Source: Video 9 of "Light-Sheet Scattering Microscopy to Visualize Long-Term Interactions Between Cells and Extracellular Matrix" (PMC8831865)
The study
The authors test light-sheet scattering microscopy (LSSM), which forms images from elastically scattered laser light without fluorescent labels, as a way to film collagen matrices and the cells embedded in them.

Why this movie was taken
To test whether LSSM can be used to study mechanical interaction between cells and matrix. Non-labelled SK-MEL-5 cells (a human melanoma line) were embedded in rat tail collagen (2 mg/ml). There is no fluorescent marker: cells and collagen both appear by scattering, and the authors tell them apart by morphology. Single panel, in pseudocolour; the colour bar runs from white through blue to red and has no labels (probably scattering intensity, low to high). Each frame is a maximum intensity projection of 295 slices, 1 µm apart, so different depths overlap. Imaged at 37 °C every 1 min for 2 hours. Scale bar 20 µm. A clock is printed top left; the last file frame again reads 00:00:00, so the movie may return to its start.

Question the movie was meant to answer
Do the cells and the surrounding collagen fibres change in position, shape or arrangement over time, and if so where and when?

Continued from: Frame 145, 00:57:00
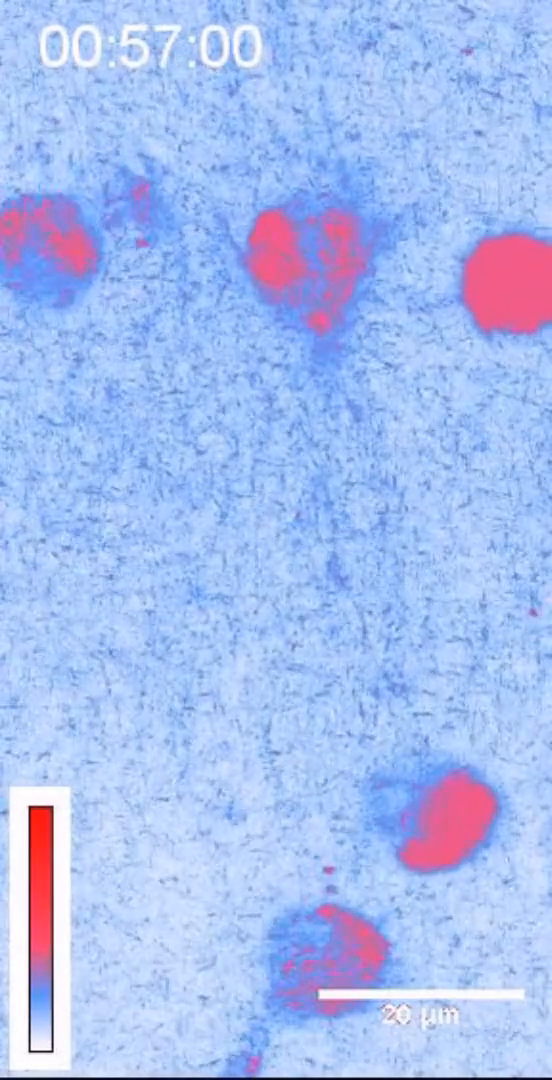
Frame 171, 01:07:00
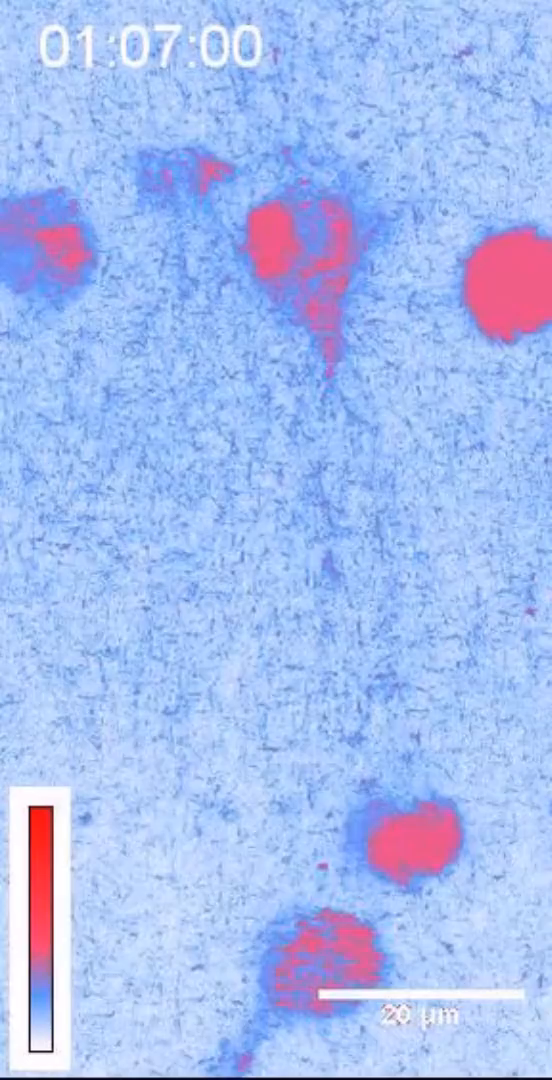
The melanoma cell above the lowest one reverses direction. Its dense body rounds up but holds position until about minute 62, then moves about 4 µm into the weak fringe, mostly after minute 63, as its opposite edge withdraws about 3 µm. The fringe I called trailing now leads, so rotation alone is not enough; rear contraction with protrusive cytoplasm ahead would fit.

The upper central cell's stub becomes a tapered, strongly scattering process, its dense material advancing about 5 µm by minute 67, probably as cytoplasm or organelles enter it. From about minute 64 a fine strand runs obliquely from its tip into the gel: a thin protrusion, or a fibril held taut. A patch in the streaks below moves just under 1 µm, partly toward the cell, while the surrounding gel shifts 0.3–0.5 µm, mostly a sideways movement shared across the field; this difference is too small to show a further pull.

The left-edge cell's remnant broadens again and travels several micrometres toward that neighbour while the cell body stays put, favouring a fragment or small separate cell, though a thin tether could be invisible. The lowest cell keeps its tail as its dense crescent disperses by minute 62.

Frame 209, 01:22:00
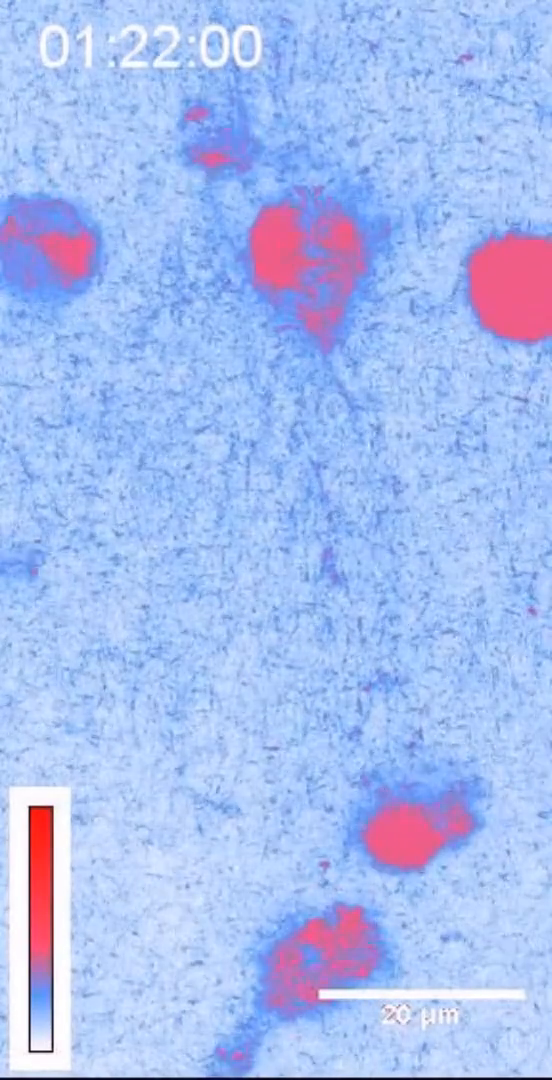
The upper central melanoma cell draws its leading process in but keeps a thin connection to the gel. The process loses strong scattering by minute 69, and its tapered tip is about 2 µm shorter by minute 82. The fine oblique strand at its tip, about 6 µm long, remains throughout and is especially clear from minute 79: a retraction fibre, thin protrusion or taut fibril that has now lasted over 15 minutes. Streaks farther below form a more continuous line around minutes 72–77. The patch in them stops approaching the cell, and the fibrils around it move only 0.1–0.3 µm, so the matrix is held in its drawn-in position without a clear new pull.

The left-edge cell's supposed lobe swings upright and moves about 4–5 µm while that cell stays rounded in place, further favouring a fragment or small separate cell.

The cell above the lowest one sweeps its fringe over the top to the opposite flank with little net travel, again fitting rotation or internal rearrangement. The lowest cell elongates along its tail's axis at minute 72, rounds, then elongates again by minute 82, consistent with fluctuating tension. From about minute 77 a weakly scattering structure, perhaps another cell's protrusion, appears at the left edge.

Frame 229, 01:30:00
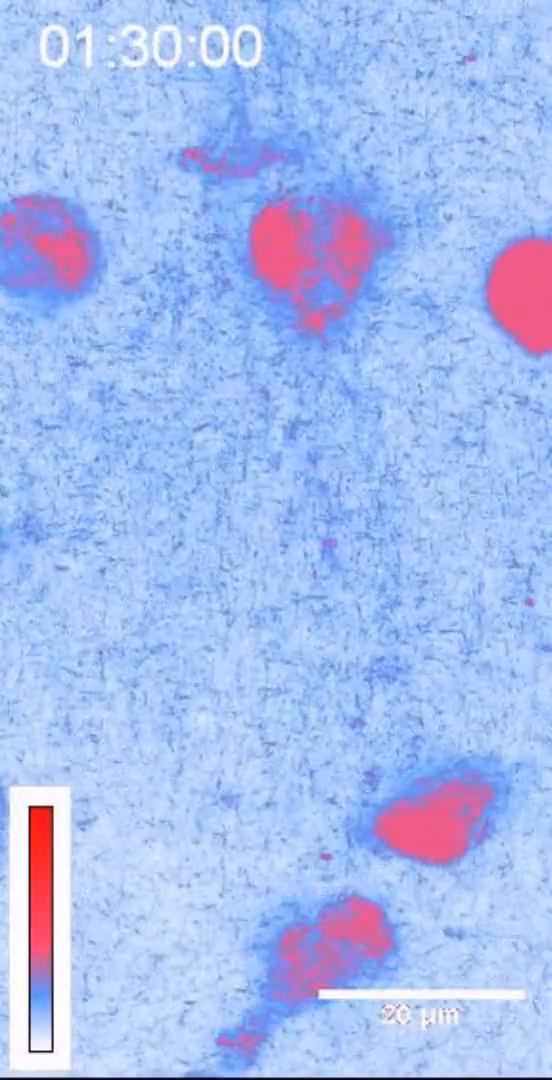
The upper central melanoma cell draws collagen toward itself a second time. Between minutes 83 and 89, fastest near minute 88, fibrils below it come up by 0.5–1 µm. Gel beneath the right-edge cell moves about 0.6 µm the same way, but gel beneath the left-edge cell hardly moves, so this is a graded pull and not drift. The cell's lower process retracts 1–1.5 µm between minutes 84 and 88, and its oblique strand fades by minute 90. Actomyosin shortening of a process that grips fibrils would explain the match in time, though neither grip nor force is visible. The patch below moves 1.5–2 µm with the fibrils.

The cell above the lowest one moves its contents into its own fringe, much as it did after minute 62: its dense body fills the fringe by minute 85, then stretches obliquely, its centre moving about 3 µm by minute 90 while the leading edge gains about 2 µm and the rear about 1 µm.

The supposed fragment flattens, widens from about 7 to 11 µm and extends thin arms, which favours a small separate cell. The right-edge cell shifts about 2 µm out of the field. The lowest cell keeps its tail.

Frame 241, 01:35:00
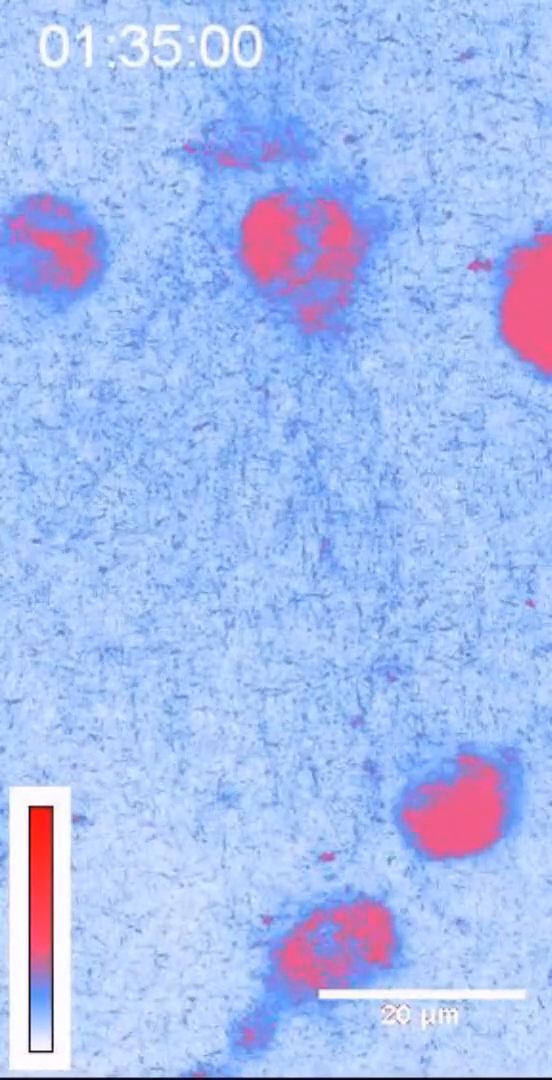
The melanoma cell above the lowest one finishes the step it had begun by bringing up its rear. Mostly between minutes 91 and 94, the tapered rear of its dense body withdraws about 3 µm and rounds off, while the front gains only about 1–1.5 µm and dense material pushes a short prong into the weak fringe. A neighbouring gel speck stays put, so this is cell movement, probably rear release and actomyosin contraction behind a modest protrusion.

The right-edge cell slips farther out of view. A small strand appears on its inner flank at minute 94 and lies apart by minute 95, perhaps a retraction fibre left on collagen.

The upper central cell's body shifts about 1 µm toward the left-edge cell above a blunter tip. The fibrils below it neither advance nor spring back after the second pull, moving 0.1 µm or less, so the strain is held even though the process is shorter; the patch among them fades. The small separate cell thickens and loses strong scattering. The lowest cell keeps its tail, its dense material ringing a weaker centre.

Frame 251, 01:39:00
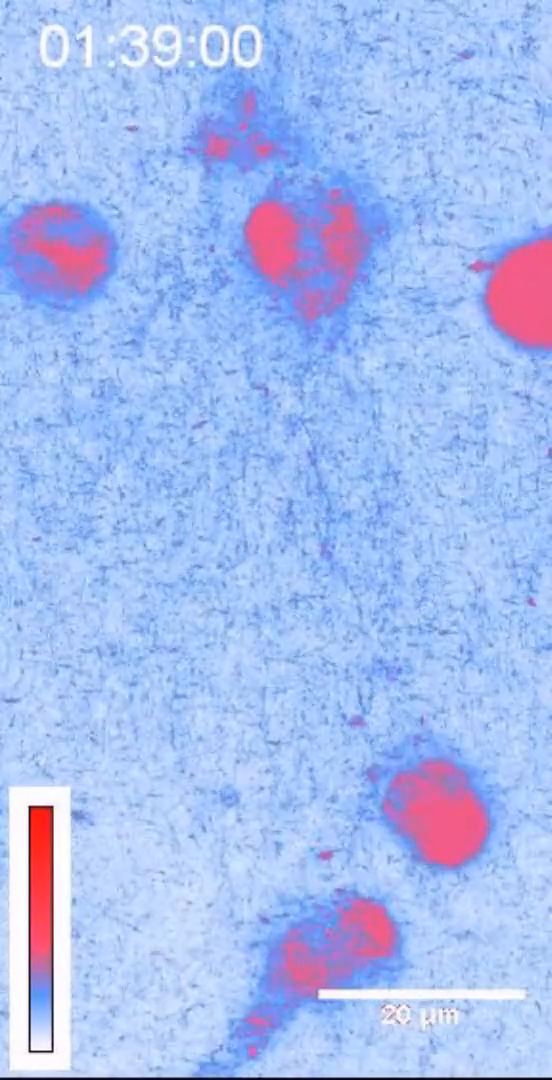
The melanoma cell above the lowest one turns before it moves, so the step it completed last time did not set a lasting direction. From 01:35 to 01:38 its dense body rounds up and its prong disappears. By 01:39 the body lies roughly perpendicular to its earlier axis, and the whole cell has shifted 1.5–2 µm away from its former right flank, mostly in the last minute. Nearby specks stay put, so contractile repolarisation fits, though the turn could be rotation.

The lowest cell's ring opens into two dense clusters at opposite poles, with strongly scattering points along its tail; organelles moving aside from a nucleus or vacuole would explain this.

The small separate cell gathers into a compact triangle with an upward process by 01:36. The upper central cell concentrates dense material on one side while its process weakens. The right-edge cell returns about 1.5 µm toward its strand, which barely moves, supporting anchorage to collagen. A fine line sharpens below the upper central cell, perhaps a fibril still under tension, since the collagen there has not sprung back.

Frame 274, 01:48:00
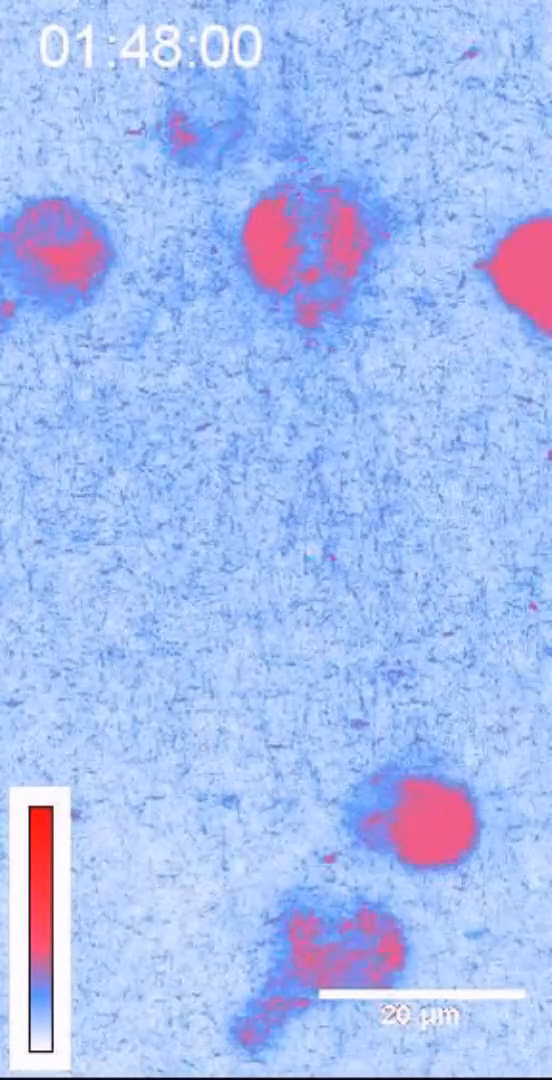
The lowest melanoma cell starts to dismantle its long-lived tail. From about 01:43 the tail's far end comes into view and draws in, retreating at least 2–3 µm by 01:48 behind a strongly scattering tip while the body stays in place and broadens around a weaker centre. This favours a cell process losing its distal hold and being reeled in by actomyosin over a collagen fibril bundle.

The cell above it rounds its dense body by 01:46, then extends its fringe about 2 µm sideways as the opposite edge follows by about 1 µm; a protrusion with contraction behind it would fit.

The right-edge cell covers its strand, then moves about 2 µm upward and tapers to a point at the strand's former site, strengthening the case for anchorage to collagen. The small separate cell shifts about 4 µm away from the upper central cell and becomes a weakly scattering ring. The fine line below that neighbour fades, so collagen alignment is again not lasting.

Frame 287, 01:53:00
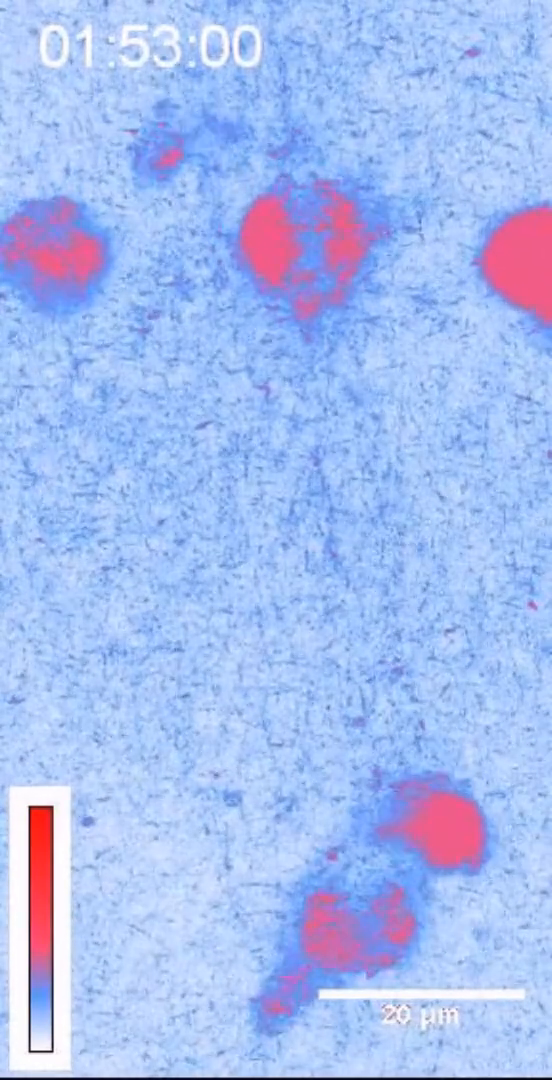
The lowest melanoma cell now frees its rear and moves forward, continuing the tail release that began earlier. Until about 01:51 the tail's tip creeps little; then it retracts about 3 µm in two minutes while the body moves 1.5–2 µm the same way, and its weakly scattering fringe spreads toward the cell above. The gel speck between them shifts only about 0.3 µm, so this is cell movement. Loss of distal adhesion followed by actomyosin shortening would fit, although elastic recoil may contribute. The fringes now nearly meet in projection, but contact is not shown.

The cell above reverses again: after 01:51 its fringe withdraws and its dense body shifts about 1.5 µm the other way, leaving a tapered prong in that fringe, probably trailing cytoplasm.

The right-edge cell rounds out over its former point. The small separate cell stretches, and its dense spot moves about 2.5 µm toward the left-edge cell. The collagen shows no lasting alignment, even where the tail let go.

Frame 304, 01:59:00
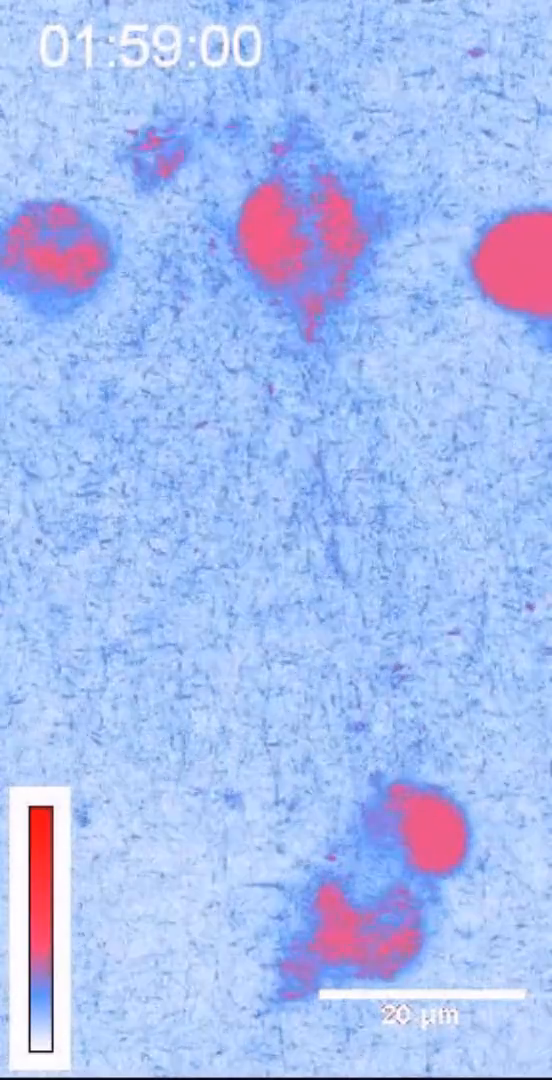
The lowest melanoma cell keeps reeling in its tail, but more slowly now that most of the forward step is done. The tail shortens into a broad stub as its tip draws in about 2 µm, while the body advances less than 1 µm and its dense material stays gathered around a weaker centre. Slower actomyosin shortening after release would fit better than elastic recoil alone.

The cell above reverses again: mostly after 01:56 its outer edge withdraws about 2 µm toward its fringe and its prong disappears, so my trailing-cytoplasm reading holds only briefly. The speck between the cells barely moves.

The upper central cell lengthens its lower process by about 2 µm. A fine line roughly 12 µm long sharpens below it, nearly in line, perhaps a fibril under tension, though it has faded before. The surrounding fibrils slip back about 0.2–0.3 µm from the cell while gel beneath the left-edge cell stays put, so at most a small part of the earlier pull is released. The right-edge cell tapers outward about 4 µm at 01:58 and is round a minute later, resembling its minute-30 bulge; a bleb or motion during the depth scan could explain both.

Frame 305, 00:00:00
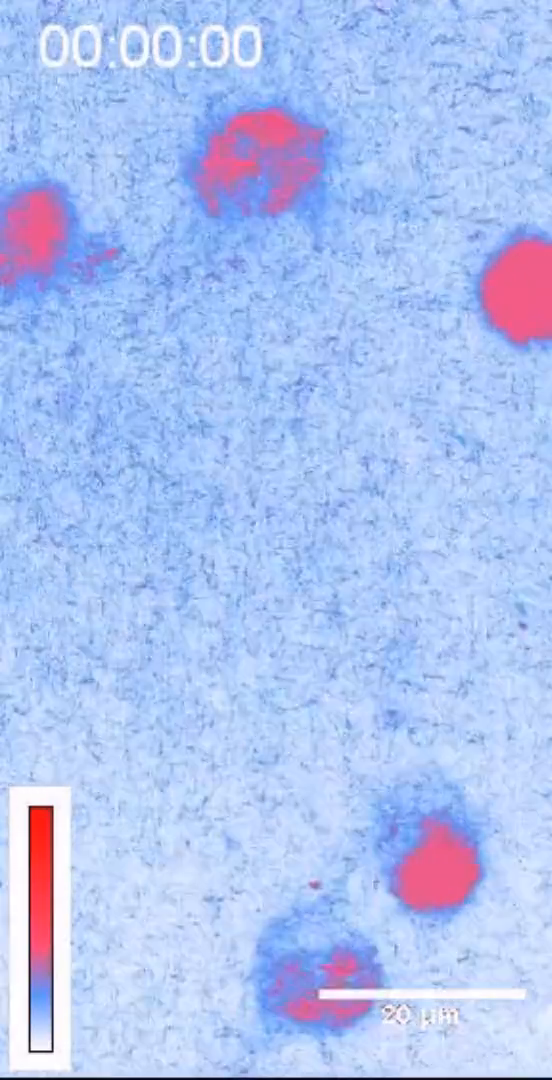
The melanoma cells do not jump back to their starting state: the clock reads 00:00:00 and the opening arrangement reappears, so the movie has restarted and nothing here is a response.

Set beside 01:59, the opening view shows the net result. The upper central cell ended about 9 µm from its origin, toward the middle of the gel, with a tapered lower process it lacked at first. The lowest cell ended about 6 µm away, beside its upper neighbour. The other three bodies shifted only about 2–4 µm despite constant probing, as expected if protrusion and contraction kept changing direction.

The collagen has moved too, and unequally. Fibrils below the upper central cell lie about 3 µm, locally over 4 µm, closer to it; gel beneath the left-edge cell has risen by less than 1 µm; gel above the right-edge cell has shifted about 1 µm down the field. Cell and fibrils therefore converged, which drift cannot produce and cell traction would. The speck between the two lower cells rose almost 3 µm with this gel, so much of their net shift may be carriage by the matrix. The fibre arrangement changes only modestly: weak alignment and a fine line below the upper central cell, without bulk realignment.

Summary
Melanoma cells in collagen probably move by extending protrusions, gripping fibrils and contracting with actomyosin. The movie shows the shape changes, the cell displacements and the matrix being drawn in, but not these molecules or forces. Over two hours the cells stayed mostly rounded and repeatedly changed direction. Between 00:01 and 00:36 the left-edge cell withdrew its strands and probed on different flanks, while a small body beside it appeared, shrank and reformed. That body later became distinct and was above the upper central cell by 01:35.

The upper central cell travelled furthest, about 9 µm net, mostly before 00:45, and formed a tapered lower process. The collagen below it moved about 3–4 µm the opposite way, toward the cell, mainly at 00:22–00:36 and 01:23–01:29. The lowest cell kept a tail for most of the movie, then drew it in from about 01:43 and stepped forward at 01:51–01:53. Its upper neighbour repeatedly shifted its dense contents relative to its weakly scattering fringe, with several reversals. The right-edge cell mostly stayed rounded, leaving a small strand near 01:35.

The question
Yes, for both cells and collagen. The cells change position, shape and internal arrangement throughout: compare 00:00, 00:22, 00:50 and 01:35, and the tail release at 01:43–01:53. The collagen moves where and when the upper central cell is active. Between 00:22 and 00:36, as the cell moves downward and forms its lower process, fibrils below it rise by about 2 µm, while gel beneath the left-edge cell rises by about 0.4 µm and gel above the right-edge cell moves slightly the opposite way. Between 01:23 and 01:29, as the process retracts, they rise by another 0.5–1 µm while gel beneath the left-edge cell hardly moves. In between, and afterward, most of the displacement is held, with only slight recoil by 01:59. Uneven and opposite movements exclude simple drift, and convergence favours traction by the upper central cell; fibroblasts in collagen likewise draw fibres inward as they extend and retract processes (PMC2764386). Because depths are projected together and no force is measured, a puller at another depth is not excluded. Rearrangement is weaker: fibrils far below the cell line up slightly along the pull from about 00:28, less so after 01:30, and a fine line there sharpens and fades. The bulk mesh is not realigned.

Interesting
1. *A small body near the left-edge cell.* By 00:50 it is a rounded, patchy ring; by 01:35 it is a flattened structure over 10 µm away. It could be a shed fragment or a small separate cell. I am confident that it moves, but unsure of its identity. Membrane and nuclear labels, viewed in the individual slices, would distinguish these.

2. *The lowest cell's persistent tail.* Clear at 00:22 and still present at 01:35, it shortens before and during the late forward step. Rear adhesion may limit migration. I am moderately confident it is a cell process; its adhesion is inferred. Integrin and actin reporters, with myosin inhibition or laser cutting of the tail, would test this.

3. *The collagen pull comes in steps.* Fibrils below the upper central cell are drawn in during two short episodes separated by about 45 minutes of near stillness. Intermittent contraction of a gripping process would explain this. I am confident of the displacement, and moderately confident that this cell causes it. Tracking fibrils slice by slice, with myosin inhibition to see whether they relax, would test it.

